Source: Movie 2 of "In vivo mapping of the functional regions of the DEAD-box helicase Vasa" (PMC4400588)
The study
The authors make transgenic Drosophila melanogaster expressing eGFP-tagged Vasa (Vas) with deletions or point mutations, and test which functions each version supports in vas mutant females and their embryos.

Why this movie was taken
It follows one early embryo from a vas1 mother carrying egfp-vasΔ636-646, which lacks a short conserved stretch near the C-terminus; a companion movie shows the egfp-vas+ control. vas1 mothers make Vas only in the germarium, so the transgene is the Vas source tested here. Green is eGFP-Vas; the grey image appears to be transmitted light (not stated). Single panel, spinning disk confocal, embryo under halocarbon oil, posterior end at right. The red printed clock runs from 14:35:10 to 16:55:20 (about 140 min, 59 frames, about 2.4 min apart if evenly spaced). No scale bar in the frames.

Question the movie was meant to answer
How do the eGFP-Vas signal, the nuclear divisions and the cells at the posterior pole behave over time in this embryo?

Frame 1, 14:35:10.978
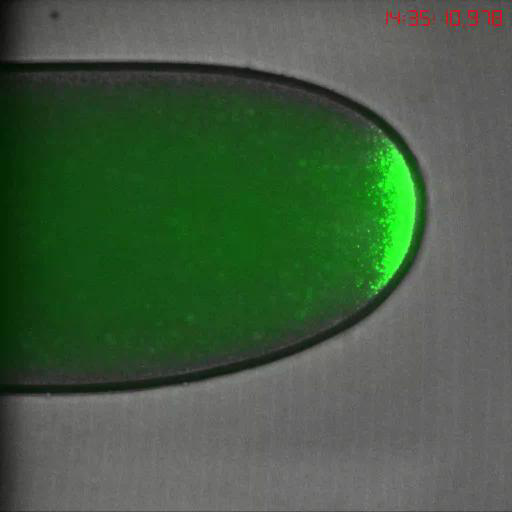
This is the posterior half of a Drosophila embryo still in its syncytial phase, when nuclei share one cytoplasm and normally divide rapidly without cytokinesis. In wild type, Oskar assembles germ plasm at the posterior cortex during oogenesis and recruits Vasa, an RNA helicase, into granules with mRNAs such as nanos. Nuclei reaching the posterior cortex around cycles 9–10 trigger budding, and the buds pinch off as pole cells, the germline founders, before the somatic nuclei cellularize. The Vasa seen here is maternally supplied and lacks residues 636–646, so the movie tests whether that stretch is needed to localize Vasa, hold it in germ plasm and pass it into pole cells.

At this moment the mutant protein is already strongly concentrated at the pole: eGFP-Vas forms a dense cortical crescent with separate granules along its inner edge. A weak, diffuse glow fills the interior, but much of it may be yolk autofluorescence rather than cytoplasmic Vasa. The deletion therefore does not prevent initial localization, although the crescent looks saturated, so its amount cannot be judged. The posterior surface is smooth, with no buds and no discernible cortical nuclei, so the embryo is probably in an early cleavage cycle, with its nuclei still deep in the yolk.

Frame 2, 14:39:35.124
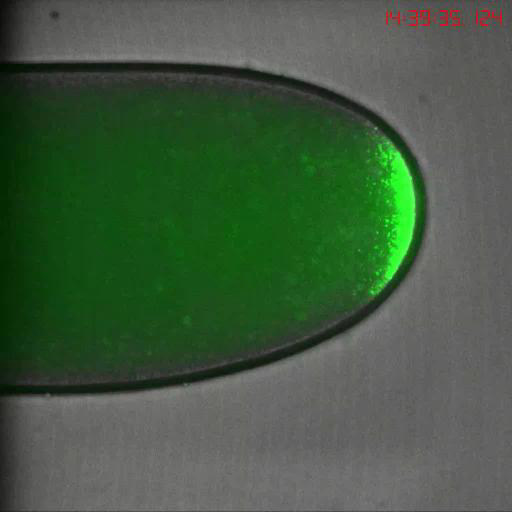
The germ plasm is still held at the posterior cortex, but its Vasa-rich layer has become thinner over these four and a half minutes. The inner margin of the solid eGFP-Vas crescent has moved toward the cortex, most clearly at the middle of the pole, leaving a looser fringe of separate granules behind it, while the crescent's span along the cortex is nearly unchanged. The mutant Vasa is therefore not visibly spreading forward along the cortex.

The layer may be compacting against the cortex, with cytoplasmic flows of the cleavage cycles rearranging its loosely held inner granules. Some protein loss, bleaching or a small focus shift could also shrink the saturated zone, so this is not yet evidence of degradation or weak anchoring. The posterior surface remains smooth, without buds or recognizable cortical nuclei, so the thinning precedes any visible pole-cell formation. Faint, ill-defined patches of eGFP-Vas in the interior cannot be identified as nuclei.

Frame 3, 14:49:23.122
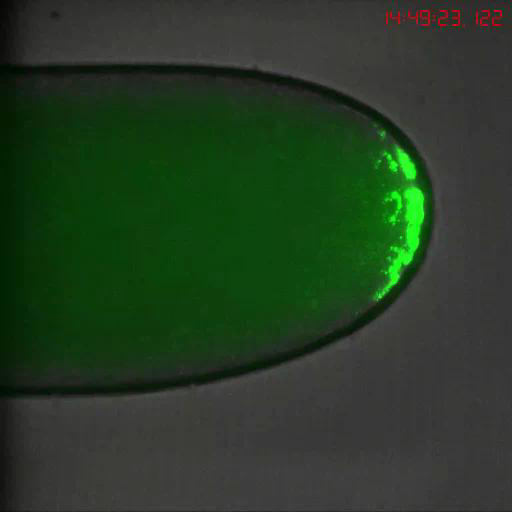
Nuclei have probably now reached the posterior pole, and the germ plasm is reorganizing around them. In just under ten minutes, about one syncytial cleavage cycle, the continuous eGFP-Vas crescent has broken into thick cortical blocks with a cleft between two of them and a lobed outer edge. The loose inner fringe has gathered into hooked clusters, separated from the blocks by a Vasa-poor zone. In wild-type embryos, arriving centrosomes release germ plasm from the cortex, and dynein carries its granules along astral microtubules. The same process would explain these clusters, although neither nuclei nor centrosomes can be resolved here.

The lobes and cleft may mark the first budding, but no separate pole cell is visible. The mutant Vasa still moves as coherent granules and stays at the pole, so the deletion does not visibly block this remodelling. The interior looks dimmer, but so does the transmitted-light background, so this is not good evidence of Vasa loss.

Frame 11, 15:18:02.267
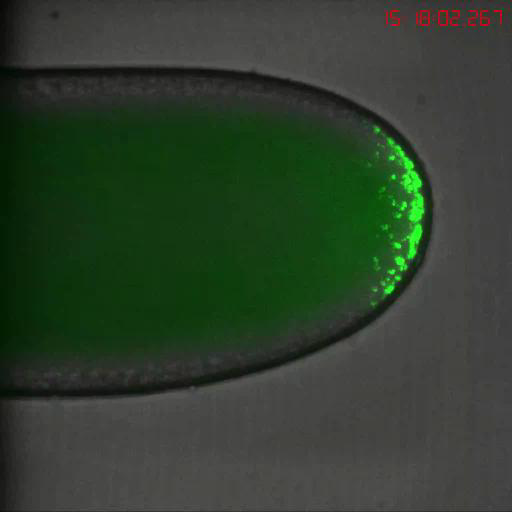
The germ plasm appears to be caught up in the embryo's syncytial division cycles, with budding that starts but is not yet visibly completed. By 14:53 the Vasa-rich blocks had rounded into a row of bud-like bodies, which supports the earlier suggestion of budding. They largely rejoined into a continuous layer by 15:00 and separated again by 15:03. At 15:10 they flattened a second time, into a thinner cortical band, and by 15:18 they had spread inward again as smaller clumps. The whole pole changes together each time, as expected if buds swell in interphase and flatten at a shared mitosis about every ten minutes, although nuclei remain unresolved.

In wild type, buds around cycle 10 pinch off as a cap of round cells, which then divide asynchronously only once or twice (PMC7843132). Here, small clumps and scattered inner granules still hug the cortex, and the posterior surface shows no clear cap. Pole-cell formation may be failing or delayed, or cell outlines may be hidden. The smaller clumps probably reflect germ plasm being shared among more nuclei, or loss of Vasa. The grainy, Vasa-poor periplasm along the flanks now looks wider, consistent with yolk-free cytoplasm and nuclei gathering there for the blastoderm.

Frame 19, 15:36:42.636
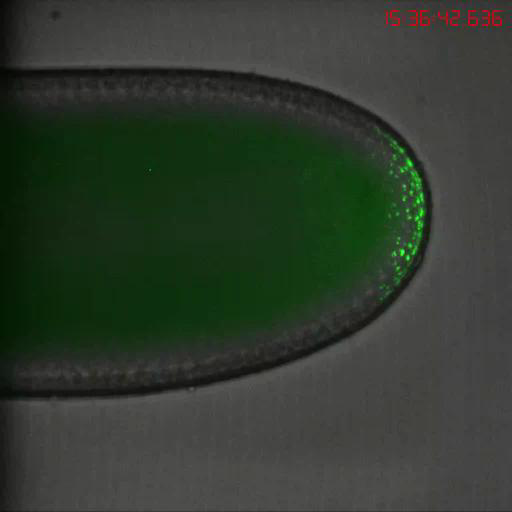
The germ plasm is breaking up inside the posterior periplasm instead of being packaged into a recognizable pole-cell cap. By 15:24 the heavy eGFP-Vas clumps had flattened together into a thin, beaded cortical layer, a third collapse that probably marks the next mitosis. This time the bright area fell by more than half in six minutes and the clumps did not re-form. From 15:28 the layer resolved into small, separate granules, some of which now lie well inside the cortex. Mutant Vasa is therefore probably being lost as well as divided among nuclei, although bleaching or focus could contribute. In wild type, pole cells retain Vasa, whereas germ plasm left in the soma normally disappears.

Meanwhile, the flank periplasm deepened and by about 15:28 showed regular dark and light units, probably cortical nuclei or their surrounding cytoplasm, whose pattern is starting to blur by 15:36. The soma is therefore progressing toward blastoderm, making a simple developmental delay less likely. The diffuse signal stays with the yolk and is excluded from this periplasm, so much of it may be autofluorescence.

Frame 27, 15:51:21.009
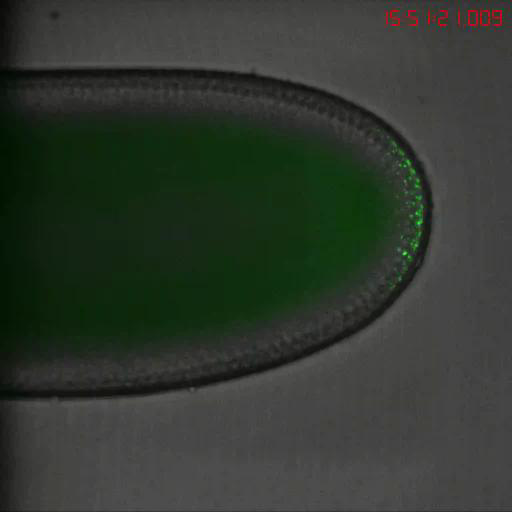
The soma has very probably completed another nuclear division, and the posterior pole divides in step with it. Along the flanks, the earlier units blurred into a nearly featureless periplasm around 15:40–15:44. By 15:49 they had been replaced by a sharper row just beneath the surface, with a clear layer between it and the yolk. The new units sit about 30% closer together, as expected when nuclei double once within a single layer. At 15:44 the scattered Vasa granules also moved back toward the cortex, a fourth flattening. These collapses, at about 15:00, 15:10, 15:24 and 15:44, are separated by roughly 10, 14 and 20 minutes, like the lengthening last syncytial cycles of wild type. Cycle 14 has therefore probably begun, although no ingrowing membranes can be identified yet. Pole nuclei that had been captured as pole cells would be expected to leave this shared rhythm.

At the pole, eGFP-Vas granules changed little until about 15:40, then became steadily smaller and dimmer, with fewer deep ones remaining. The survivors lie within the periplasm, in line with the somatic nuclear layer, and no pole cells are visible outside it. This strengthens the case for failed packaging, although bleaching may contribute to the dimming.

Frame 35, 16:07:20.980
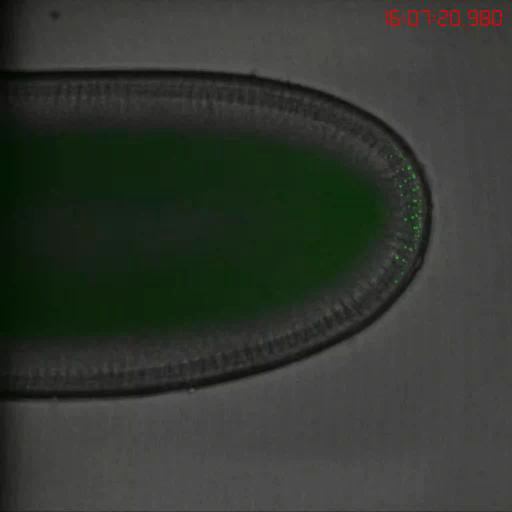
The soma has very probably entered the long interphase of cycle 14 and is preparing to cellularize. No mitotic blurring recurs over these 16 minutes. Instead, the short cortical units lengthen into closely packed columns, faint at first and clear by about 16:03, while the periplasm deepens and the yolk edge retreats. In wild-type embryos at this stage, microtubule baskets elongate the nuclei and membrane furrows grow in between them. The columns are probably elongating nuclei with cytoplasm between them, as a furrow front cannot be identified with confidence.

At the pole, the mutant Vasa continues to fade gradually: its granules become smaller, dimmer and sparser, without regrouping into cells. The survivors are scattered through the same layer as the columns, so the blastoderm is probably about to enclose them in somatic cells. The posterior surface still carries no pole-cell cap, so failure now looks likelier than delay. Because the yolk signal dims too, bleaching probably adds to any real Vasa loss.

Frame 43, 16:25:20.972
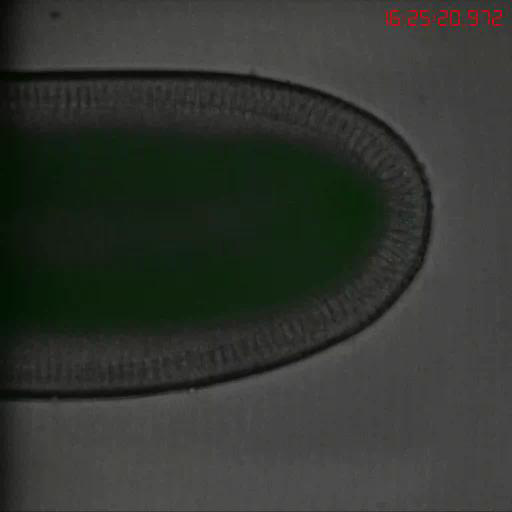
The somatic blastoderm is closing around the posterior pole as the last visible germ plasm disappears inside it. The eGFP-Vas granules continue a steady decline almost in place, losing about half their contrast by 16:17, leaving only traces by 16:21 and almost none by 16:25. They do not gather or move outward, and no pole-cell cap lies beneath the eggshell. In wild type, the soma clears germ plasm that pole cells fail to capture, so dispersal or degradation in somatic cytoplasm is plausible. However, in the companion control movie, Vasa inside the pole cells also dims almost out of sight during cellularization. Bleaching, scattering and the display threshold could therefore account for much of the fade, and the position of the granules says more than their loss.

Meanwhile, the cortical columns lengthen and sharpen, and by 16:21–16:25 they form a continuous radial palisade through the region that held the granules. This fits advancing cellularization, with nuclei elongating and furrows deepening between them, although furrow tips remain unresolved. Somatic development thus proceeds without visible germline founders.

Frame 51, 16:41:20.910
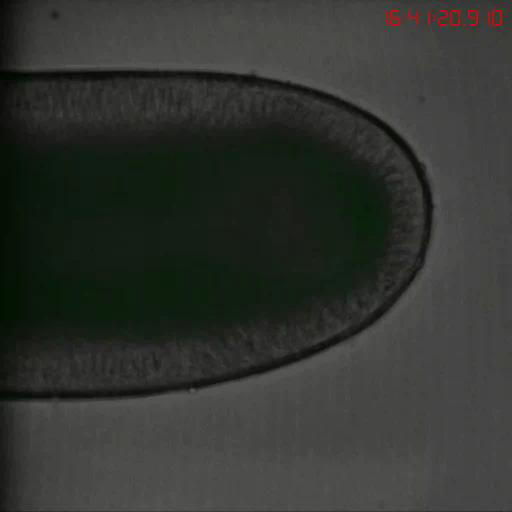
The posterior blastoderm is probably completing cellularization as a somatic epithelium, still without visible pole cells, and its dorsal side is just beginning to move. At 16:25 the flank columns ended at a faint line short of the yolk. By about 16:33 that line was gone and the columnar texture reached deeper, as expected if the furrows had passed the nuclear bases and were lengthening the cells toward the yolk. The line could instead have been the basal edge of the nuclei, and individual membranes remain unresolved.

From about 16:33 the even palisade becomes finer and less regular, with tilted streaks. From 16:35–16:37 a thin dark gap opens between the dorsal cell sheet and the eggshell, and by 16:41 it is widest beside the pole, while the ventral side stays pressed against the shell. The dorsal-posterior cells are therefore probably starting to flatten and change shape ahead of midgut invagination, although no fold has formed yet.

No Vasa granules reappear, so the loss is not a brief flicker, and nothing suggests late germline rescue. The residual yolk signal keeps dimming, especially centrally, so bleaching or increased scattering probably contributes to the fading.

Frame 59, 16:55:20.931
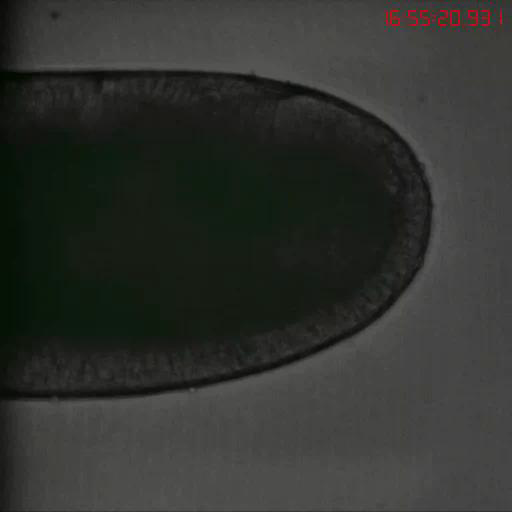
The embryo has begun gastrulation: the dorsal-posterior epithelium is folding in as the probable posterior midgut primordium, and the germ band is starting to extend. The narrow gap dorsal to the pole widened quickly after 16:43, and by 16:47 the cell sheet there had flattened well away from the eggshell, leaving a dark, fluid-filled space. By 16:51 the gap and the sheet behind it had shifted toward the head, and by 16:55 most of it had closed to a cleft, with another small notch farther forward, perhaps a dorsal fold. In wild type, apical myosin constriction drives this infolding, and cell intercalation in the germ band pushes the primordium forward.

Wild-type pole cells ride this plate inward, and in the companion control movie a few Vasa-positive cells do sit on the infolding tissue. Here no clear cluster of round cells sits in the gap, the strongest sign yet that none formed. A single bright point at 16:47 did not persist, so it is not evidence of returning Vasa. An inner boundary with pale bodies at the pole may mark a second cell layer, possibly mesoderm. Somatic morphogenesis therefore starts without a visible germline.

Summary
In wild type, germ plasm anchored at the posterior cortex is captured by budding pole cells, which keep Vasa while the soma clears it. Here, the mutant Vasa starts in a dense posterior crescent (14:35), so it can localize without residues 636–646. At 14:49, probably as nuclei arrive, the crescent splits into blocks and inner clusters. Bud-like bodies appear by 14:53, but the whole pole flattens and re-separates repeatedly, at about 15:00, 15:10, 15:24 and 15:44, and no pole-cell cap becomes recognizable. These intervals lengthen like the last syncytial cycles. After 15:24 the germ plasm breaks into small granules within the periplasm. Around 15:44 the cortical units blur and re-form about 30% closer together, fitting one more nuclear doubling and entry into cycle 14. Nuclei and furrows probably elongate from about 16:00. The remaining granules fade steadily inside the forming epithelium and are almost gone by 16:25. Cellularization is probably near completion around 16:41, when the dorsal-posterior sheet begins to leave the eggshell, and it folds inward by 16:47–16:55. Somatic development thus reaches gastrulation without visible germline founders.

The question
The movie answers largely. It is clear for eGFP-Vas: strong posterior localization (14:35), remodelling (14:49), dispersed granules (15:51) and near-complete loss of visible signal (16:25). Saturation early on and bleaching prevent measurement of its amount, and Vasa in the control embryo's pole cells also dims almost out of sight, so the fade itself is not a mutant trait. Nuclear divisions are inferred, without a nuclear marker: the pole flattens as one, and its 15:44 flattening coincides with the blurring of the somatic units. This agrees with the authors' description that posterior divisions stay synchronous with the soma, whereas those of control germ cells do not. Budding probably begins, yet no stable pole cells appear at 15:51, 16:25 or 16:55. In the control movie, by contrast, Vasa gathers into a compact cluster of round cells outside the blastoderm, some later seen on the infolding tissue. One optical plane could miss a few cells. One embryo of each kind, with genotype here inferred from file order, cannot by itself assign the failure to the deletion.

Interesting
Bud-like bodies form and then rejoin (14:53–15:00), so the defect may lie in pinching off rather than in starting buds. Confidence is moderate, because membranes are unresolved. Imaging membrane, histone and myosin markers alongside Vasa, in mutant and control, would show whether constriction fails.

The largest loss of bright germ plasm, more than half between 15:18 and 15:24, accompanies a flattening, and the clumps never re-form. Uncaptured germ plasm may be scattered by successive somatic mitoses; in gcl mutants, germ plasm also spreads to neighbouring somatic territories and the interior (PMC7843132). Confidence is low to moderate, because focus could contribute. Unsaturated volume imaging with a spindle marker would test this.

At 14:49 some granules gather in hooked clusters inside the cortical blocks. They may be moving along astral microtubules, which would mean that the mutant granules still engage dynein-based transport even though packaging fails. Confidence is low to moderate. Labelling centrosomes and microtubules, tracking granules quickly and acutely inhibiting dynein would test this.

